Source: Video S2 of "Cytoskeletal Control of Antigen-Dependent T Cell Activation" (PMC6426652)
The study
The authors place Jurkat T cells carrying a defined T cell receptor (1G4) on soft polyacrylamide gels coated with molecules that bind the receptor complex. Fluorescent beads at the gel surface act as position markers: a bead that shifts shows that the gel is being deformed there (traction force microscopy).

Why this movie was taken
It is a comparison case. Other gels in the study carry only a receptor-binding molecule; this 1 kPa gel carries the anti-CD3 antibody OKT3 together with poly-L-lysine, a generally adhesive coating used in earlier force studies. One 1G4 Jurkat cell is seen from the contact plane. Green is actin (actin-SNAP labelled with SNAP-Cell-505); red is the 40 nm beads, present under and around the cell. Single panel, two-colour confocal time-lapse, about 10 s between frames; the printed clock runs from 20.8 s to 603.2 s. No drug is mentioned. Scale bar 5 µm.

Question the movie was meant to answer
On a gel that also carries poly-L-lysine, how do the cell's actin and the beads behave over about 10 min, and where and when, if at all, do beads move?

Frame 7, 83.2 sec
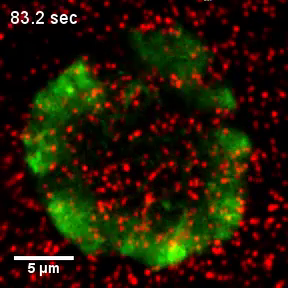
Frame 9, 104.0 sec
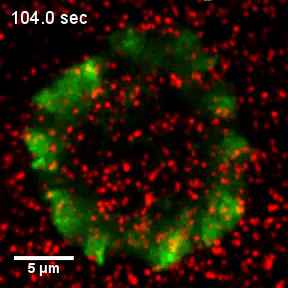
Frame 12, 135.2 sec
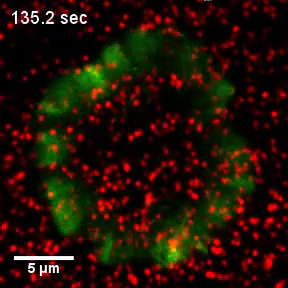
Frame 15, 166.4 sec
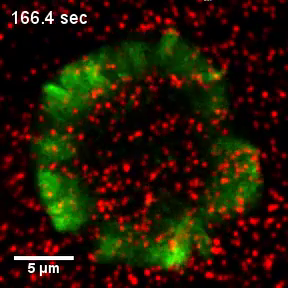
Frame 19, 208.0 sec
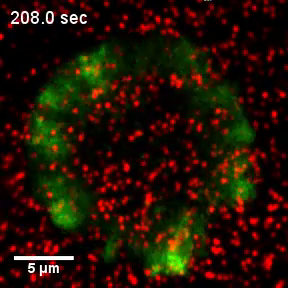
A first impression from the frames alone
Gel strain builds slowly and collectively and is held, while the actin lobes above it turn over in tens of seconds. Earlier tracking in the notes puts ring beads about 30 nm inward by 166 s, 85 nm by 333 s and 150 nm by 541-603 s. Beads well outside hardly move, and no wedge or lobe makes a clear local tug. By eye the bead pattern looks almost fixed, yet individual lobes assemble and vanish within 20-40 s. Established: actin flow coupled to adhesions can drag a soft gel. Inference: many short-lived links, perhaps through poly-L-lysine, average the local bursts into one long-lived load. The study's receptor-only cell behaves differently, with single beads that jump and recoil. Alternatives are slow cortical contraction or slow gel relaxation.

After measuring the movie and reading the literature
Slow gel pull, with small nudges from lobes
One T cell on a sticky, receptor-activating gel slowly draws the gel inward by about 0.15 micrometre over ten minutes, as the authors already report, while its short-lived actin lobes come with only small average shifts of about 0.02 micrometre.

As a T cell grips an activating surface, actin at its rim assembles and is swept inward; if that flow is linked to a soft gel, the gel is dragged too. The first reader saw slow, collective, held strain beneath short-lived lobes. Everything below is one cell, and no drug, second cell or force-free frame exists to test the cause.

The slow strain is real. All 148 tracked ring beads trend inward, about 25 nm by 166 s and 130-170 nm at the end, while beads well outside stay nearly still. Simulated static beads with the true actin bleed move at most 1 nm. Local actin loses its memory within about 30-80 s, so lobes and strain run on different clocks.

Two parts need correcting. The load is not smoothly held: it slipped from about 0.73 to 0.55 of its late value, then rose to 0.97, mostly within 40 s, and independent bead halves agree. And lobes are not wholly silent. In the outer 3 um, beads shift outward around 189 of 279 local actin peaks, in 65 of 90 beads and all 12 sectors, by about 15 nm, deepest ten seconds before the peak. The effect vanishes 3-5 um inside and does not repeat in two receptor-only movies. Why it happens is untested. The source shows on glass that flow slows when the edge expands, which could briefly ease the drag; lobe optics are not excluded.

The contrast with the receptor-only cell mmc2 is large. Thinned to 10.5 s and put through the same tracker, it still shows steps over 300 nm in 3 of 26 beads, though tracking swaps may contribute; here 0 of 148 beads have an excursion of that size, and injected tugs are recovered in 13 of 15. Events between frames would be missed, and stiffness and ligand also differ, so poly-L-lysine cannot be named as the sole cause.

The main finding is the authors' own. They write that global contractile forces gradually increase over 10 min with poly-L-lysine and that its adhesion masks load-fail events. Figure S2 plots the growing traction ring, a total force with a plateau, and a poly-L-lysine-only cell with little force. That control speaks against gel relaxation. Others report whole-contact force growth over minutes in cytotoxic T cells and coupling of protrusion cycles to traction in other cells. What remains is a small lobe-locked ripple in one cell, unrepeated so far. Faster imaging of OKT3-only and combined gels at one stiffness would settle it.

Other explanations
1) Rising cortical or myosin contraction contributes to the slow part: about 45%. For: steps shared across the cell. Against: only indirect; in receptor-only cells Y27632 leaves the load-fail rate unchanged (Figure 2H). Untested on this coating.
2) Passive gel relaxation or drift: below 5%. Pattern is radial around the cell; far beads still; PLL-only force stays low, with a small late rise.
3) Bleed of actin into red: below 3% for the slow strain; about 15% for the local shift. Static simulated beads give r about -0.02 and 0 nm against -0.12 to -0.145 and 5-6 nm, but the shift shrinks from 17 to 14 nm after bleed subtraction, and optical effects of the lobe were not tested.
4) Fast tugs missed at 10 s sampling: about 35% that some are. Paper loads last a median 9.3 s and 139 nm. One-frame injected tugs are recovered, and mmc2 thinned to 10.5 s at 83 nm/px still shows steps over 150 nm in 10 of 26 beads and over 300 nm in 3 of 26 (tracking swaps not excluded) with the same tracker. Events wholly between frames are invisible.
5) Gel stiffness or ligand, not poly-L-lysine, makes the difference: about 30%. Receptor-only movies are 3 kPa with HLA-9V; this is 1 kPa with OKT3.

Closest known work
Nearest, opened: PMC6426652 (source). Same movie and cell type; reports slow global contraction and masking by PLL. Left as new: the measured partial slip and step, and the small lobe-locked shift, in 1 cell.
PMC13614940 (opened, passages): primary CTLs on anti-CD3 gels; inward pinching at the actin rim, total force rising from 150 s, peaking after 300 s, then falling. Same kind of whole-contact build-up; no local lobe timing in the passages read.
PMC8942371 (opened, passages): local Rac1 activity, protrusion-retraction cycles and local traction in other cells; same kind of local coupling, different adhesion.
PMC8966475 (opened, passages): CTLs on PLL plus anti-CD3 gels of 0.7-1.2 kPa; traction and edge dynamics, no local coupling in the passages read.
PMC2581916 (opened, passages): fibroblasts; low traction in continuous protrusion, high force in later periodic contraction.
PMC4753286 (opened, passages): review describing Hui 2015.
PMC4325839, Hui 2015 (tried, not readable): Jurkat traction on PLL plus anti-CD3 gels; may already hold the time course or the lobe timing; unchecked.

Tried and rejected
Local shift as a feature shared with receptor-only cells: rejected. mmc5 event test -1.4 nm (null -3.5 to 3.2; 181 of 322 peaks) and mmc6 -0.1 nm (null -3.6 to 3.0; 61 of 96); 3-6 um bands also null. The weak correlation of the same sign in mmc5 (-0.09, null sd 0.022 at zero lag) and up to -0.05 in mmc6 (sd 0.044) is not enough. Filters and sampling differ from the main movie.
Bleed as cause of the slow strain: rejected. Focus: r 0.25. Whole-cell actin or area driving the steps: r -0.10 and -0.05 at zero lag, up to 0.3 at other lags, no null made.
Single tug events on kymographs: largest 115-145 nm in dim, crowded beads; not claimed. Of injected 400 nm tugs only 6-7 of 15 read above 200 nm (single-bead median 297), so large tugs are underestimated.
Slow build in receptor-only movies: mmc5 ring +25 to 37 nm by 151 s against +15 outside; mmc6 +10 to 15 against +10; too short to compare.
A check returned no output and was replaced by a check. Red dims at frames 4-5; frames 1-5 are left out of trends.

